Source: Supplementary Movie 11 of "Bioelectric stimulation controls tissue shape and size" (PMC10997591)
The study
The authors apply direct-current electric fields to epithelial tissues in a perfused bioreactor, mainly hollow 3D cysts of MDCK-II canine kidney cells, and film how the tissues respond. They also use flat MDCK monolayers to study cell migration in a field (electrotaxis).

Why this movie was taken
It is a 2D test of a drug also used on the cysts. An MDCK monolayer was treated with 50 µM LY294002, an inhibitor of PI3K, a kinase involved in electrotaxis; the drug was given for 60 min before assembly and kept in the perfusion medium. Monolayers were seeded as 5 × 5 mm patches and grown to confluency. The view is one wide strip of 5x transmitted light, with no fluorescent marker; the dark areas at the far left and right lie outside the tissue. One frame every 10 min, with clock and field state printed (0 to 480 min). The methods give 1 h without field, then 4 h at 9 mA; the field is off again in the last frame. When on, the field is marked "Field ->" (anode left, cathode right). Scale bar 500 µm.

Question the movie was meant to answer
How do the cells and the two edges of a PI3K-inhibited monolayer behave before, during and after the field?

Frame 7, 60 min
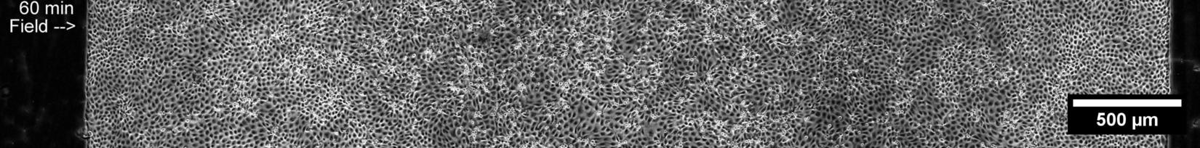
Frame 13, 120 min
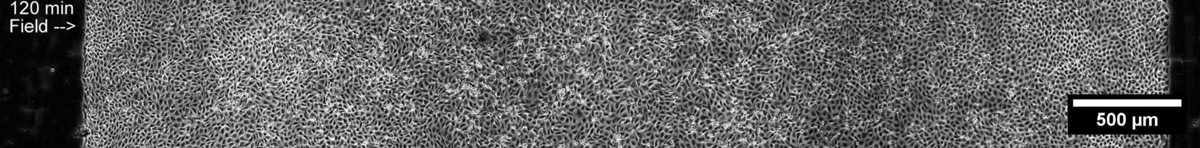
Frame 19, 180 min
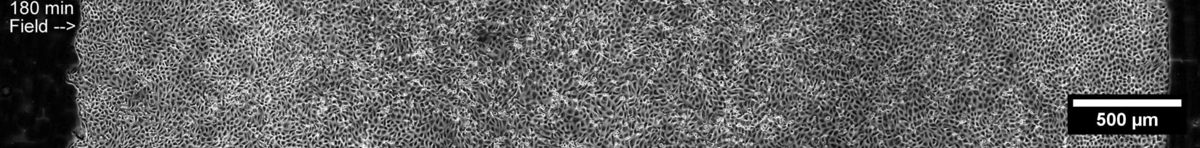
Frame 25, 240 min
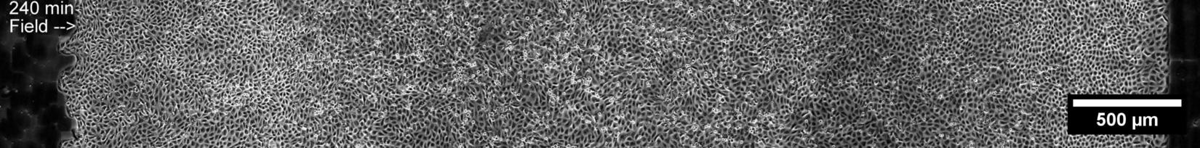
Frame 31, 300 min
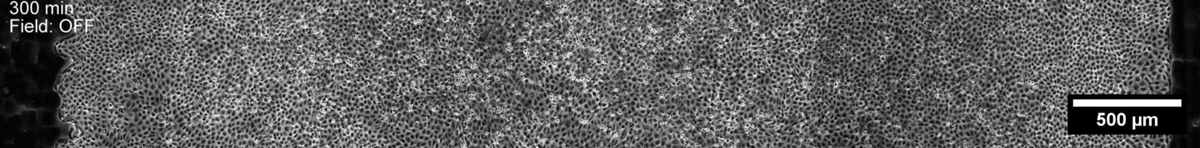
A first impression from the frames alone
Two mechanical domains: a fast cathode-side half runs into a slow anode-side half, while the anode-facing border moves off on its own. Seen: tissue about 0.3-1.5 mm behind the anode-facing border creeps at 10 µm/h or less while the cathode-side half travels several times faster and the anode-facing border advances about 100 µm in the field (notes). Inference: the sheet should be compressed near its middle and stretched both behind the leading border and inside the trailing one. That strain pattern could explain the brief backward drift of anode-side cells after switch-off. Alternatives are a pre-existing density difference, electrode-side pH, ion or heating differences, or uneven drug exposure.

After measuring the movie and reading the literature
Drugged cell sheet: rear half outruns front half
In one kidney-cell sheet treated with a PI3K blocker, an electric field drove the rear (cathode-side) half toward the anode several times faster than the front half by the last hour of stimulation, so tissue converged near the middle and stretched at the rear border, but cell counts did not prove that the middle was squeezed.

Only one sheet was filmed, in one field direction, without a matched control, so cause cannot be tested here. The proposed squeezing of the middle also failed its most direct test. What remains is a clear motion pattern in that sheet.

The authors describe this PI3K-inhibited MDCK monolayer simply as migrating toward the anode. Tracking shows that late in the field this is true mainly of its rear. Cathode-side tissue moves anodally at 34-47 µm/h, while tissue 0.7-1.5 mm behind the anode-facing border moves at 3-10 µm/h. The split appears in 4 of 4 row bands and survives synthetic calibration and inspection of raw kymographs. Usable substrate marks do not drift and no image-tile pattern appears.

The slow half is not blind to the field. It begins at about 13 µm/h and then slows, while the rear half accelerates. In the first half hour, fast motion even reaches into it, so the two domains develop with time. The anode-facing border advances 96 µm while tissue 0.34 mm behind it moves about 8 µm, although the border also advances with the field off. The cathode-side border nearly stays in place while tissue just inside is drawn away by 78 µm. Cells there look enlarged, and density falls 17-26% with 3 of 4 detectors, later recovering.

The strain interpretation is therefore partly supported. Convergence near the centre, 3-4% per hour, is measured, and rear stretch has three lines of support. Integrated flow predicts about 8% central compression at 250-300 min, but counts range from +7 to -10%, rising with only 2 of 4 detectors. Counts behind the leading border range from -9 to +7%. After switch-off, front tissue drifts backward at 6 µm/h while the rear still moves forward at about 15. Relaxation and memory would explain this, and both are known in untreated sheets, but stress was not measured.

Initial density alone does not explain the asymmetry: both ends were dense, and correlation over 12 bins is weak. Uneven drug action is the strongest rival, because the authors report that half the dose stalls cells. Electrode effects are untested.

The paper does not report or plot this in its text, Fig. 5 or the supplement parts examined. The nearest work, Wolf 2022 (PMC8962779), already has zoned electrotaxis, recoil and memory. What is left is the drug-reversed setting and a slow zone over a millimetre deep on the leading side. An untreated monolayer in Movie 13 moved evenly, but its borders are out of view. This is a new case of a known kind, worth repeating with reversed polarity and nuclear labels.

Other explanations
1. Unequal drug effect (about 22%). Methods: 25 µM stalls, 50 µM reverses electrotaxis, so weaker inhibition on the anode side could stall it. Against: drug pre-incubated and perfused; the front first moved anodally, then slowed. No drug measurement; not excluded.
2. Electrode pH, ions, heating or field non-uniformity (about 12%). No data and no polarity reversal. The moving transition argues only weakly against it.
3. Pre-existing tissue difference (about 8%). Density is lowest in the centre and high at both ends; correlation of speed with initial density over 12 bins is -0.16 to -0.20. This speaks against density alone, not against other seeding or adhesion differences.
4. Flow outside the 0.69 mm strip or a local swirl (about 6%). Vertical motion of 11-14 µm/h near x 536-608, locally up to about 20, makes one-dimensional strain approximate.
5. Tracking, stitching or drift artefact (2%). Rejected.

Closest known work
Nearest: PMC8962779 (Wolf 2022; opened, passages and part of results). Same: 5 x 5 mm MDCK sheets, PIV, edges and bulk differing, post-field edge recoil, bulk directional memory, strain-rate waves. Differs: untreated, cathodal, 3 V/cm; bulk treated as one region in the parts read.
PMC10925272 (opened, passages). Same: edges slower than bulk, adaptation, recoil. Differs: untreated; slow zones are edge zones, with trailing and top slower than leading.
PMC11186957 (opened, passages): adaptation-excitation model of bulk velocity; edge preference within about 200 µm.
PMC8307614 (opened, passages): adhesive mouse keratinocyte sheets resist the field and the leading edge retracts; here it advances.
PMC13440421 (opened, passages): patterned fields build density at the cathode; different cause.
Left as new: a position-resolved PI3K-inhibited (anodal) sheet, with a slow leading interior more than 1 mm deep. Not found in the searches; non-open papers could not be checked.

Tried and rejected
- Tile or stage artefact and PIV bias: rejected.
- Initial density as sole cause: weak correlation.
- Central compression by counting: first detector gave r 0.93 at 470 min; across four detectors r was 0.90 to -0.05 late and 0.81 to -0.63 at 250-300 min. Withdrawn as proof.
- Stretch behind the leading border by counting: sign depends on detector. Withdrawn.
- Rear stretch by counting: 3 of 4 detectors. A control band (x 1000-1060) changed +5, +1, -5, -9% over the same time, so detector drift of this size exists.
- Spectral spacing and anisotropy: no clear pattern.
- Movie 13 as a control: no borders in view.

